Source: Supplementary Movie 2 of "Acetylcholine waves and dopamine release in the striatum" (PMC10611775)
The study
The authors image acetylcholine sensors in the dorsal striatum of head-fixed mice, measure dopamine release in striatal slices, and model how cholinergic interneurons and dopamine axons interact.

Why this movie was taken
It shows spontaneous acetylcholine signals in a ChAT-IRES-Cre mouse whose dorsal striatum expresses the fluorescent sensor iAChSnFR (brighter when acetylcholine rises), viewed through a 1 mm GRIN lens. The mouse was head-restrained, stationary, in the dark, without external stimuli. Top: ∆F/F video, lateral up, medial down, anterior left, posterior right; the cyan line appears to outline the analysed region. Bottom: scrolling space-time plot of the same signal averaged perpendicular to the mediolateral axis; vertical axis −500 µm (lateral) to 500 µm (medial), horizontal axis time in ms, colour from blue (low, 1) to yellow (high, 5), probably z-score. Black dots mark the position of maximal activity; the central black line marks the frame shown above. 20 frames per second (50 ms apart), about 2.4 s in all, slowed 5 times.

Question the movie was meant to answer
How is the acetylcholine signal distributed across the imaged area over time, and how does the position of its maximum behave along the mediolateral axis?

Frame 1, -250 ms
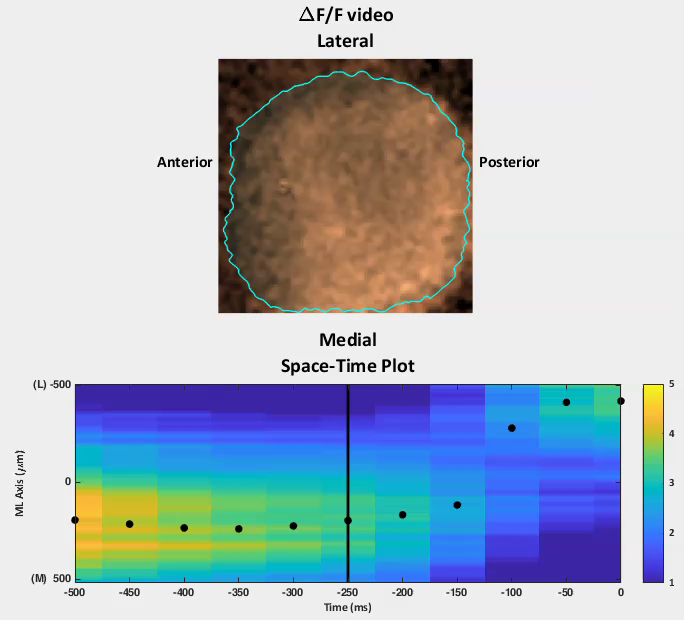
Cholinergic interneurons are only a few percent of striatal neurons, but their dense, overlapping axons supply most of the striatum's acetylcholine. They are known to fire spontaneously at a few spikes per second, while acetylcholinesterase quickly clears what they release, so local acetylcholine follows the recent balance of release and breakdown. In slice work, acetylcholine acts on nicotinic receptors on dopamine axons, where it can trigger dopamine release, and on muscarinic receptors on neighbouring neurons. iAChSnFR reports this pooled transmitter rather than the spikes of single interneurons. With the mouse still, in the dark and without stimuli, the recording asks whether acetylcholine rises everywhere at once or in regions that shift across the striatum.

Acetylcholine is already uneven: the medial striatum is high, the far lateral striatum lies at the floor of the scale, and the maximum sits about 200 µm medial of centre. This medial episode is waning. Its signal has fallen from above 4 to just over 3 in 250 ms while its peak has barely moved, suggesting that clearance now outpaces release there, with sensor unbinding probably also shaping the decline. The anterior side looks darker too, but uneven expression or light collection could produce that, so brightness alone does not rank anterior and posterior release.

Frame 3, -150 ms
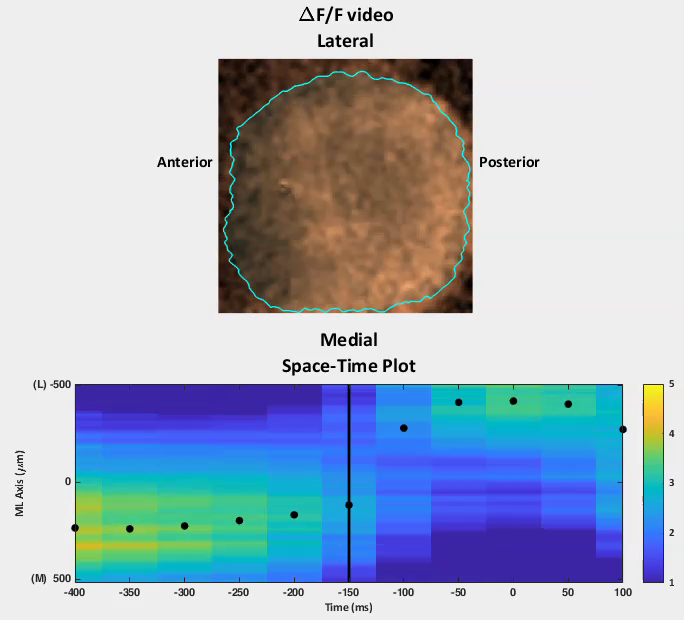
Acetylcholine is now being handed over between regions: the medial striatum loses transmitter while the lateral striatum begins to gain it. Over 100 ms the medial signal drops from just over 3 to about 2.5, with the far medial edge falling to about 1.5, while the lateral edge climbs from about 1 to 1.4 or more. In the tissue, the whole medial strip dims from anterior to posterior and the lateral margin brightens slightly, most on its posterior side, so the profile flattens. The lateral rise overlaps the medial decline rather than waiting for it to finish.

The maximum drifts only about 80 µm laterally, to roughly 115 µm medial of centre, partly because the medial side fades fastest. Acetylcholine diffuses only about 10 µm in this time, even before acetylcholinesterase acts, so medial transmitter cannot have supplied the lateral rise. Lateral cholinergic axons are probably starting to release their own, through local recruitment or a delayed shared input; this interval cannot separate those.

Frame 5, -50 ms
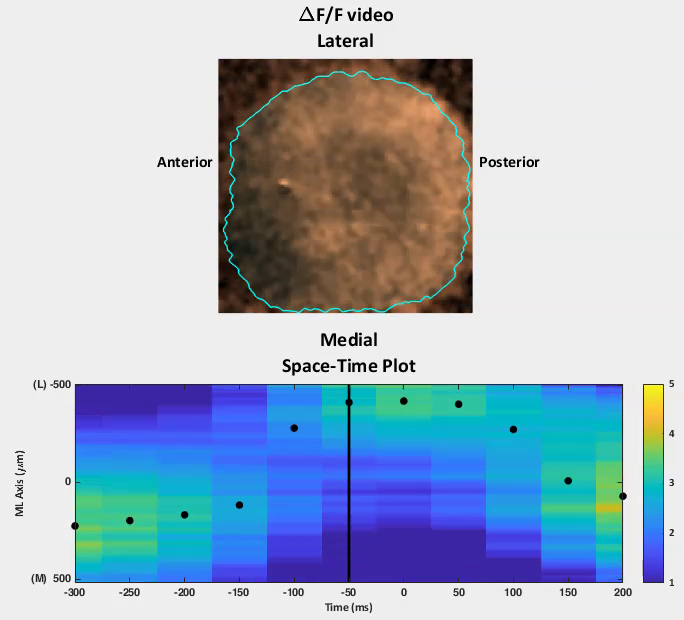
Lateral striatum now takes over as the main site of acetylcholine. Its signal rises from about 1.5 to 3 in 100 ms, while the medial signal keeps falling, reaching the bottom of the scale beyond about 250 µm medial. The maximum moves roughly 400 µm laterally in the first 50 ms, but only about 130 µm more in the next, settling near the lateral edge.

The first step looks like a switch in dominance between regions. Central acetylcholine falls as the maximum passes, from about 2.3 to 1.6, so no crest crosses the centre. That weakens simple neighbour-to-neighbour recruitment along this axis and favours separately timed release. Posterior-central tissue falls as well, so no route around the posterior side is visible, though activity could have entered from outside the field. Medial interneurons have probably reduced their release while acetylcholinesterase clears the remainder; dopamine acting on their D2 receptors could contribute, but dopamine is not measured here.

Along the lateral margin the gain is larger posteriorly than anteriorly, whereas anterior-medial and posterior-medial tissue lose about equally.

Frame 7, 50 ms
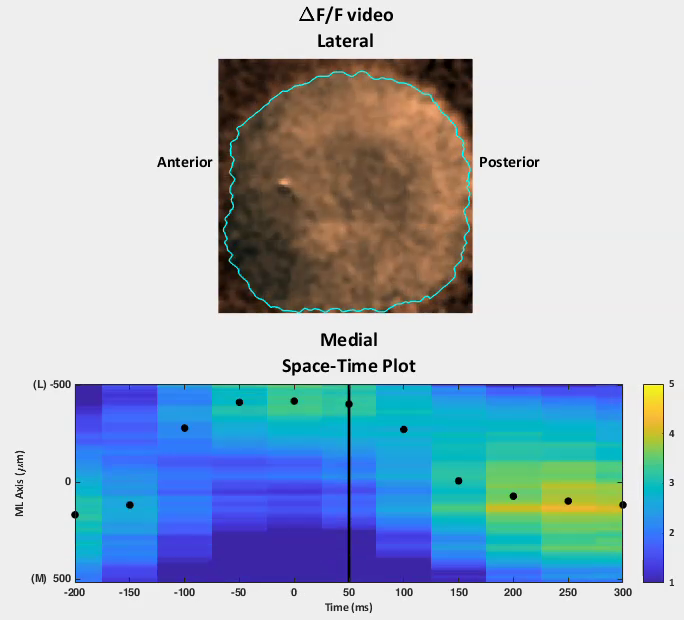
Lateral striatum now holds its acetylcholine high while the medial side stays low, so the maximum dwells just over 400 µm lateral of centre instead of travelling on. The lateral signal gains a little, from about 3 to 3.3, by 0 ms and then slips only slightly. Medial signal fell much faster than this just before, so slow sensor unbinding alone is unlikely to sustain the plateau; lateral axons are probably still releasing about as fast as acetylcholinesterase clears.

Tissue beyond about 250 µm medial remains at the floor of the scale, which hides any further decline. The tissue view shows almost no further loss there, either anteriorly or posteriorly, so the medial trough has probably levelled out. Reduced interneuron firing could explain it, but spikes are not measured.

Between 0 and 50 ms, everything from about 100 µm lateral to 200 µm medial of centre edges up by a similar small amount, taking the centre from about 1.6 to 1.8, while the lateral side is still high. Axons in this intermediate tissue are therefore beginning to release again before the lateral episode has ended.

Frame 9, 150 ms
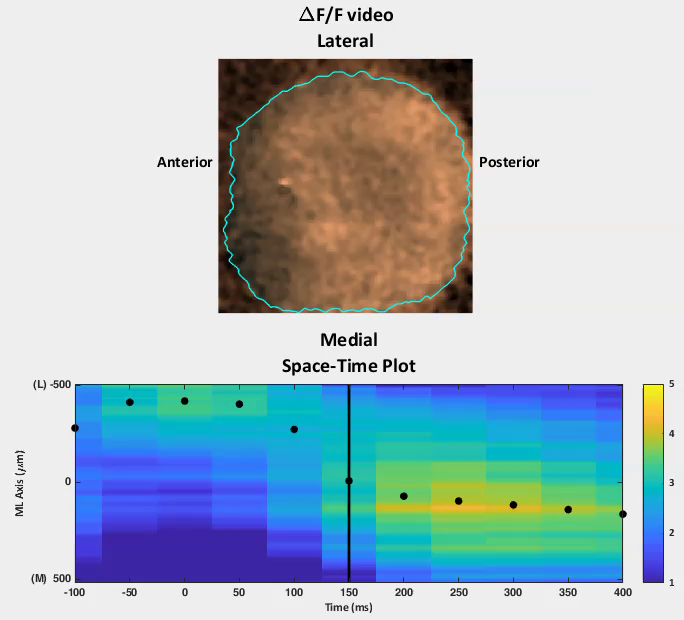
Acetylcholine release now returns to the centre and medial striatum while the lateral episode subsides. The lateral edge falls from just over 3 to about 2, while the centre climbs from about 2 to 3. Unlike on the outward switch, the centre truly rises as the maximum reaches it, so intermediate tissue does take part. But tissue from about 100 µm lateral to 200 µm medial rises almost together, within the 50 ms sampling. Only tissue beyond about 300 µm medial recovers later, and there the floor of the scale hides exact onsets.

The maximum moves about 130 µm, then 265 µm, medially in successive 50 ms steps, far too fast for diffusing acetylcholine. Its marker sits at the centre although tissue about 130 µm medial is already higher, so it probably tracks the middle of the broad high zone, and its speed is not a direct propagation speed. A fast wave through neighbouring tissue and a broad input shared by central and medial axons both remain possible.

In the tissue, the whole central and medial field brightens, anterior-medial tissue about as much as posterior-medial, while the lateral margin dims mainly posteriorly.

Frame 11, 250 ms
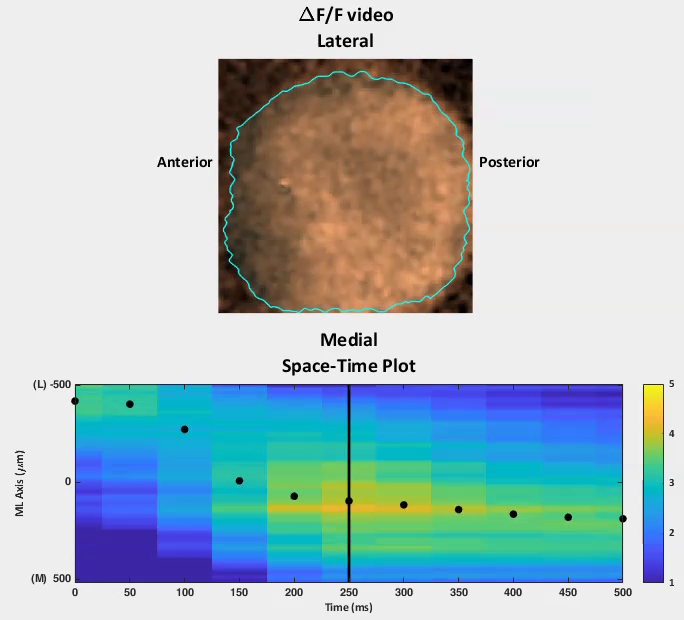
Medial-central striatum now builds its own acetylcholine episode, while lateral release shuts down. Just medial of centre, the signal climbs from about 3 to 4 in 100 ms, so cholinergic axons there are probably releasing faster than acetylcholinesterase clears. Tissue 300–400 µm medial gains slightly more, from about 2 to about 3, as the far medial side catches up; its edge leaves the floor of the scale by 200 ms. The lateral edge meanwhile drops from about 2.1 to 1.5.

The maximum slows, moving about 80 µm and then 25 µm to settle about 95 µm medial, although the signal keeps growing: release now rises largely in place.

Anterior-medial tissue gains about as much as posterior-medial tissue, so the episode spans this axis even though the anterior side looks darker. Lateral striatum has now fallen after its own peak, and the medial striatum did so earlier, which would fit delayed inhibition, perhaps through dopamine, but withdrawn excitation would look the same.

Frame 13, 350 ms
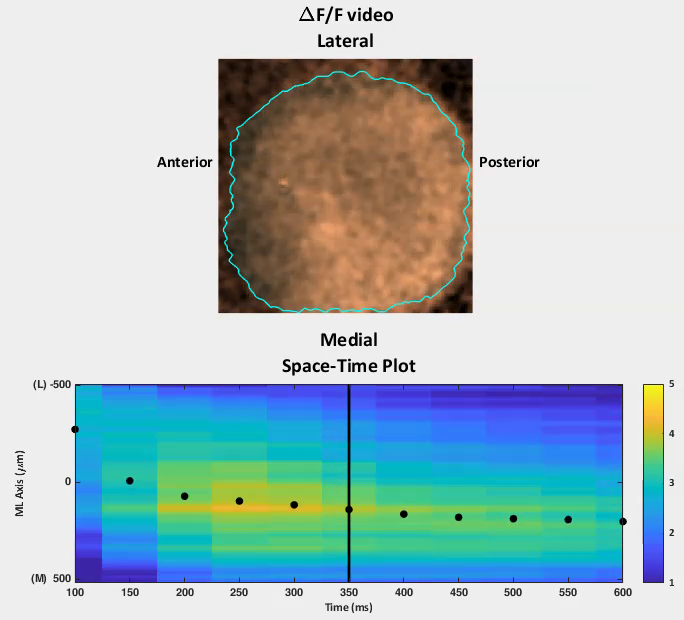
The medial-central acetylcholine episode has passed its crest, and release there is probably tapering so that acetylcholinesterase slowly gains ground. About 100 µm medial, the signal holds close to 4 until 300 ms, then slips to about 3.6. Tissue 200–350 µm medial stays near 3.3–3.6, whereas tissue about 300 µm lateral falls from roughly 2.8 to 2.4. Acetylcholine therefore fades first laterally, then centrally, while medial axons probably keep release close to clearance.

That uneven loss explains the maximum's small steps of about 20 and 25 µm, to roughly 140 µm medial. Unlike the earlier return from the lateral side, this drift needs no newly recruited tissue: the lateral side of the episode simply drains faster. The decline is also gentler than the earlier medial collapse, which suggests that release is waning rather than abruptly stopping, although spikes are not measured.

Anterior-medial and posterior-medial tissue both hold their level here. The anterior side looks darker, but it rose as much as the posterior side during this episode, so it takes a full part.

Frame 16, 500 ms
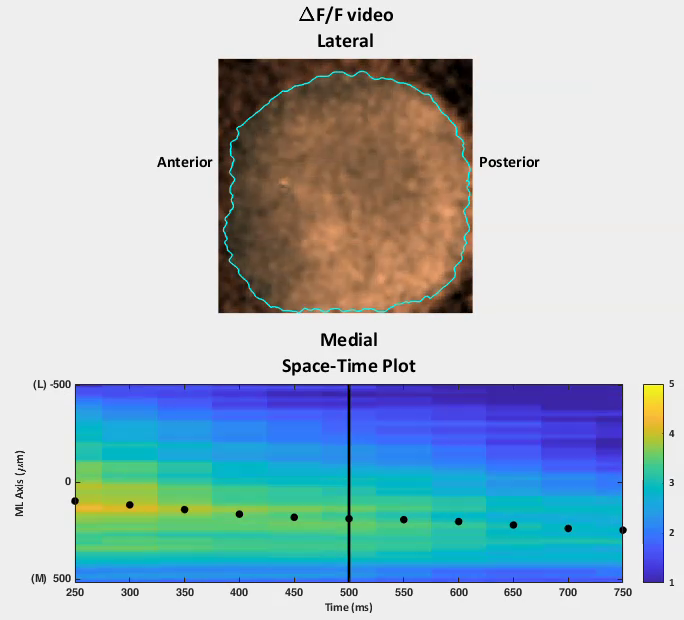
Medial striatum now sustains its acetylcholine while the rest of the field drains, so the episode becomes a slowly fading medial plateau. About 200 µm medial, the signal stays near 3.5, while the centre slips from about 3.3 to just under 3 and tissue 300 µm lateral falls from roughly 2.4 to 1.8. Acetylcholinesterase works within milliseconds, and this same tissue lost signal much faster earlier, so slow sensor unbinding alone is unlikely to hold the plateau. Medial interneurons are probably still releasing close to the clearance rate, perhaps through unsynchronised tonic firing, while lateral release remains reduced.

The maximum's medial steps shrink to about 25, 15 and 7 µm, leaving it about 185 µm medial, close to where the movie's first medial episode sat. No new medial rise leads it, so unequal decay still explains the drift. In the tissue, both the anterior and posterior ends of the medial strip hold their level while central and lateral striatum dims.

The earlier medial episode collapsed within about 100 ms as the lateral striatum rose, but this one lingers without a lateral rise, so any inhibition must vary in strength or timing between episodes.

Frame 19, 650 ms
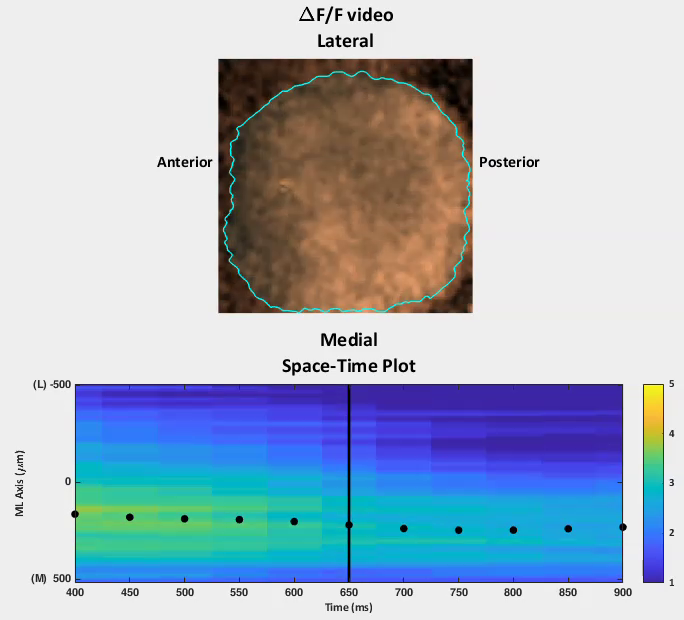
Acetylcholine is now draining across much of the field, and the medial plateau finally gives way. About 200 µm medial, the signal falls steadily by about 0.2 in each 50 ms, from roughly 3.5 to 2.9, while tissue 300–400 µm medial loses much less. The centre declines from about 3 to 2.3, and the far lateral edge reaches the floor of the scale. Medial release has probably slipped below clearance, but gradually: in its earlier collapse the same tissue lost more than 1 unit in 100 ms, so acetylcholine could fall much faster if release stopped. A slow withdrawal of release is therefore more likely than a sudden pause, although spikes are not measured.

The maximum moves only about 30 µm, to roughly 220 µm medial, again because its lateral side empties faster. The tissue dims modestly in every region, anterior and posterior alike.

Unlike the first medial decline, this one brings no lateral rise; the lateral side falls too. A medial fall therefore does not by itself trigger lateral release, which weakens simple reciprocal alternation. Broadly reduced excitatory drive or dopamine-mediated inhibition could explain the shared decline, but neither is measured.

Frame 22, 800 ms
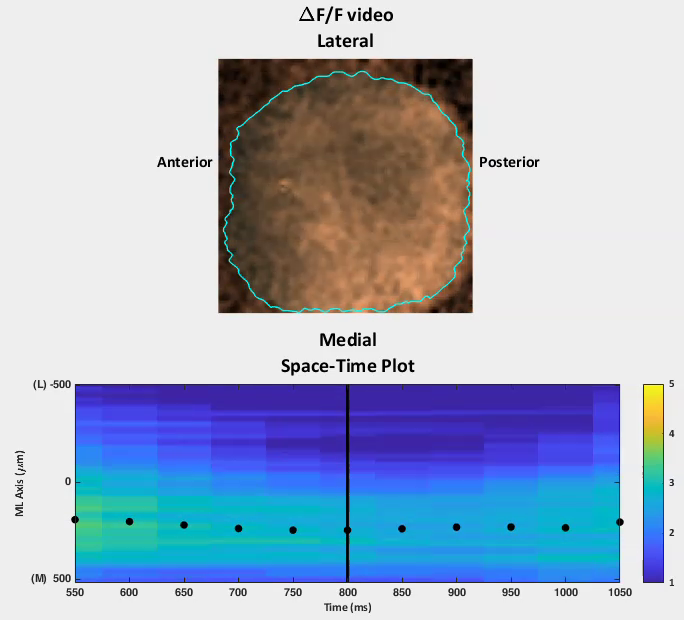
The striatum settles into a low-acetylcholine state in which medial tissue retains a weak signal while lateral release is probably too low to replace what acetylcholinesterase removes. Tissue about 200 µm lateral reaches the floor of the scale by 750–800 ms, and the centre slips from about 2.3 to 1.9. About 200 µm medial, the signal eases only from roughly 2.9 to 2.6, far slower than just before, so medial axons are probably releasing close to the clearance rate again, at a lower level. The far medial edge even gains slightly by 750 ms.

The maximum drifts about 20 µm, then 9 µm, and stops near 245 µm medial, as unequal decay runs out.

In the tissue, lateral and central striatum dims most, both anteriorly and posteriorly, while the medial strip hardly changes, so the quieting is arranged mainly along the mediolateral axis. Lateral silence need not mean that interneurons stopped firing, because the floor is not zero acetylcholine.

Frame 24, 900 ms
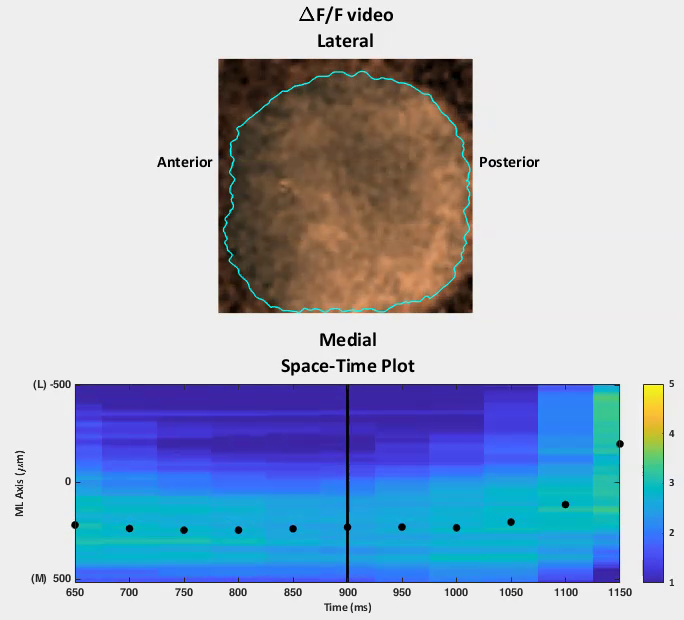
The striatum reaches the bottom of this quiet spell, with weak medial release roughly matching breakdown by acetylcholinesterase. About 200 µm medial, the signal barely changes, at roughly 2.6, while tissue about 300 µm medial eases from 2.9 to 2.6, and most lateral tissue stays at or near the floor of the scale. The maximum shifts only about 15 µm laterally, to roughly 230 µm medial, because its medial flank fades slightly; that is too little to call a new movement of activity.

The centre holds near 1.85 until 850 ms, then edges up to about 2. That gain is small, but some central axons may be beginning to release more. Anterior and posterior tissue hardly changes within each band, so the persistent brightness differences along that axis need not reflect different release.

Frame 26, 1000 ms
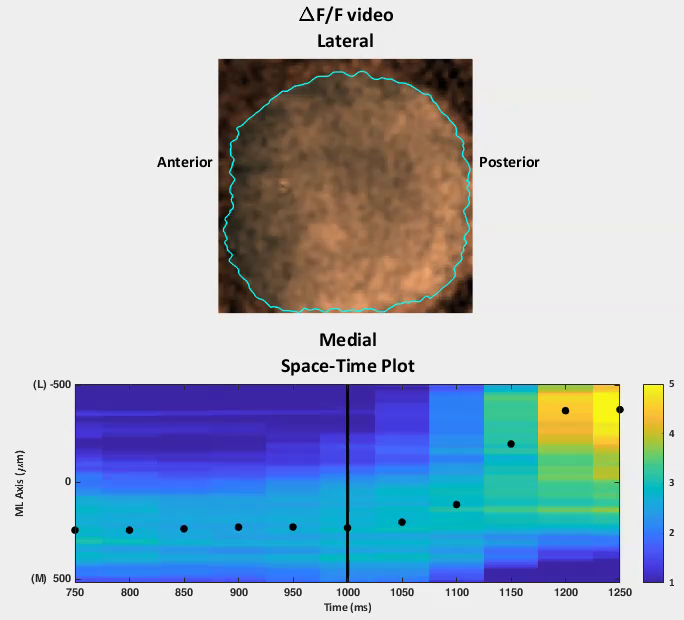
Cholinergic axons across most of the field now release slightly faster than acetylcholinesterase clears, ending the quiet spell. Central acetylcholine climbs from about 2 to 2.4, tissue 200 µm medial from about 2.6 to 2.8, and tissue near 400 µm medial from 2.4 to 2.8. Because the medial side rises too, the maximum stays about 230 µm medial and does not reveal this change.

The gain is largest in the centre and near-lateral tissue: tissue about 200 µm lateral leaves the floor of the scale and reaches about 1.4, while the far lateral edge is still there at 1000 ms. Unlike the first outward switch, where the centre fell, intermediate tissue joins in here, which fits local recruitment toward the lateral side. A broad input with staggered strength would look similar, since the floor hides exact onsets.

In the tissue, central and posterior-lateral striatum brightens most, but only slightly, and the medial strip gains a little along its whole length.

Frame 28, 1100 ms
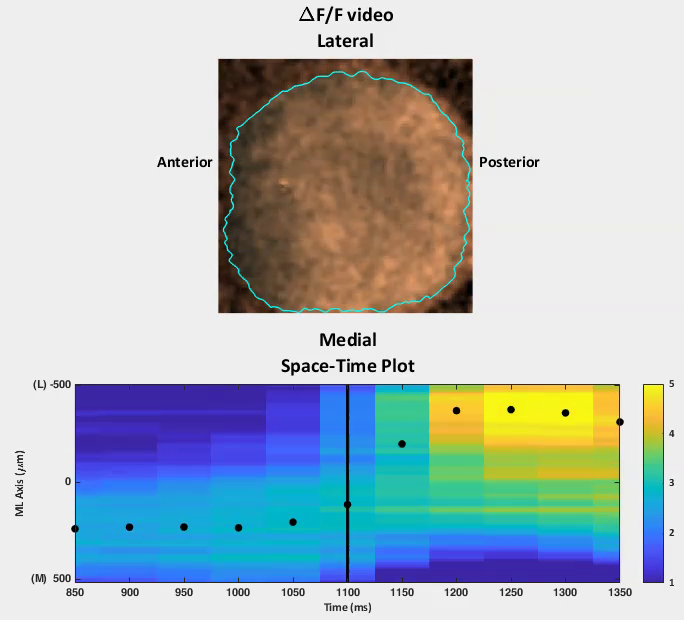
Lateral cholinergic axons now join in strongly just as release at the medial edge begins to fail. The far lateral signal leaves the floor of the scale by 1050 ms, reaching about 1.1–1.3, then jumps to about 2 by 1100 ms. The centre gains less, from about 2.4 to 2.8, and tissue near 400 µm medial holds near 2.8 until 1050 ms before slipping to about 2.4. Medial decline therefore follows the lateral onset rather than triggering it.

The maximum moves about 30 µm and then 90 µm, to roughly 110 µm medial, because acetylcholine rises on one side and falls on the other, not because a crest crosses the centre. The last lateral gain is larger at the far edge than nearer the centre, which weakens simple recruitment outward from the centre and suits an input shared by lateral interneurons.

In the tissue, the whole lateral side brightens, more so posteriorly, while the medial strip dims slightly, most at its posterior end. Competition between regions or separately timed inputs could produce this opposition.

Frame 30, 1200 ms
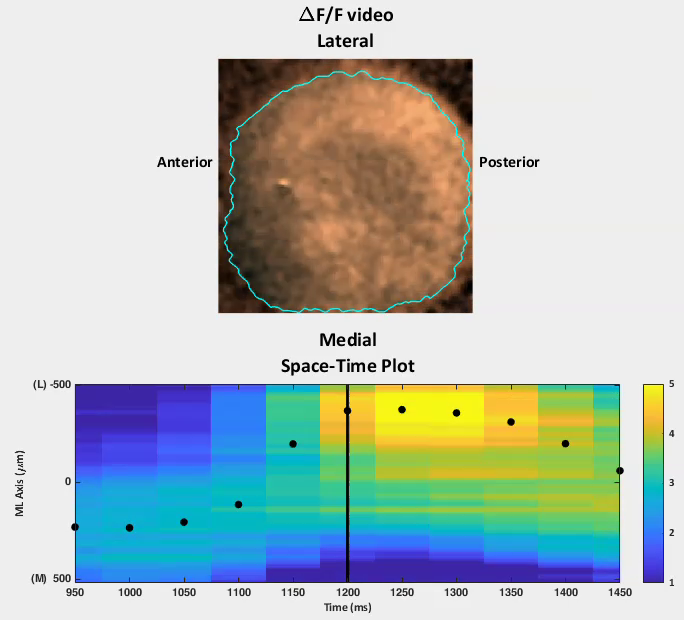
Lateral cholinergic axons now release acetylcholine in a strong, near-synchronous burst that outruns acetylcholinesterase, while medial release falls away. Lateral signal climbs from about 2 to just above 3 and then 4–4.6, steeper than the first lateral episode. The centre gains less, from about 2.8 to 3.4; tissue 200 µm medial holds near 3, and tissue 400 µm medial drops from about 2.4 almost to the floor. The response thus pivots around a steady medial zone.

The maximum moves about 310 µm, then 170 µm, to roughly 370 µm lateral. At 1150 ms, tissue about 100 µm lateral is slightly weaker than both the centre and the far lateral side, so the marker's path again does not trace a travelling crest. A shared lateral input, perhaps amplified locally, fits better.

Lateral striatum brightens along its whole anterior–posterior length, and medial striatum darkens along its whole length, so the opposition is mediolateral. In slices, synchronous cholinergic firing triggers dopamine release through nicotinic receptors, but acetylcholine also briefly suppresses later release from the same axons (PMC11976267), so the effect of this burst on dopamine cannot be inferred; dopamine is not measured here.

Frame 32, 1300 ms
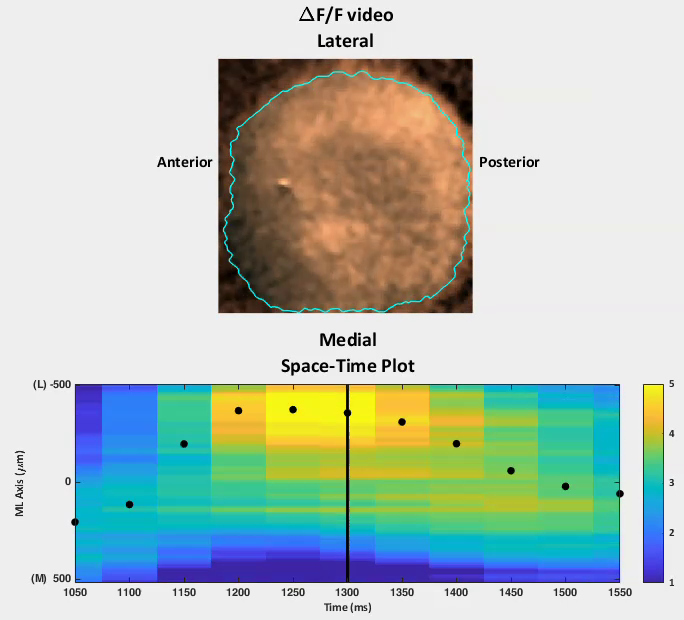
Lateral cholinergic release now crests, and the episode begins to extend into the centre. Lateral signal climbs from about 4.3 to the top of the scale, between roughly 315 and 455 µm lateral, by 1250 ms and stays there at 1300 ms. The far edge, which remains below the display ceiling, also holds at about 4.6, so the plateau is probably real and lateral axons are releasing enough to offset acetylcholinesterase. The maximum dwells 360–380 µm lateral of centre.

The centre meanwhile gains from about 3.4 to 3.6 and tissue 100 µm lateral from 3.5 to 3.9. In the second 50 ms, once the lateral side has levelled, most of the gain lies 100–300 µm medial. This order resembles the return after the first lateral episode and fits inward recruitment, though a staggered shared input could produce it too. Tissue 200 µm medial reaches about 3.25, and the far medial edge remains at the floor, so the burst is strong but still regional.

The last lateral gain is similar anteriorly and posteriorly, so the burst finishes growing across the whole lateral band.

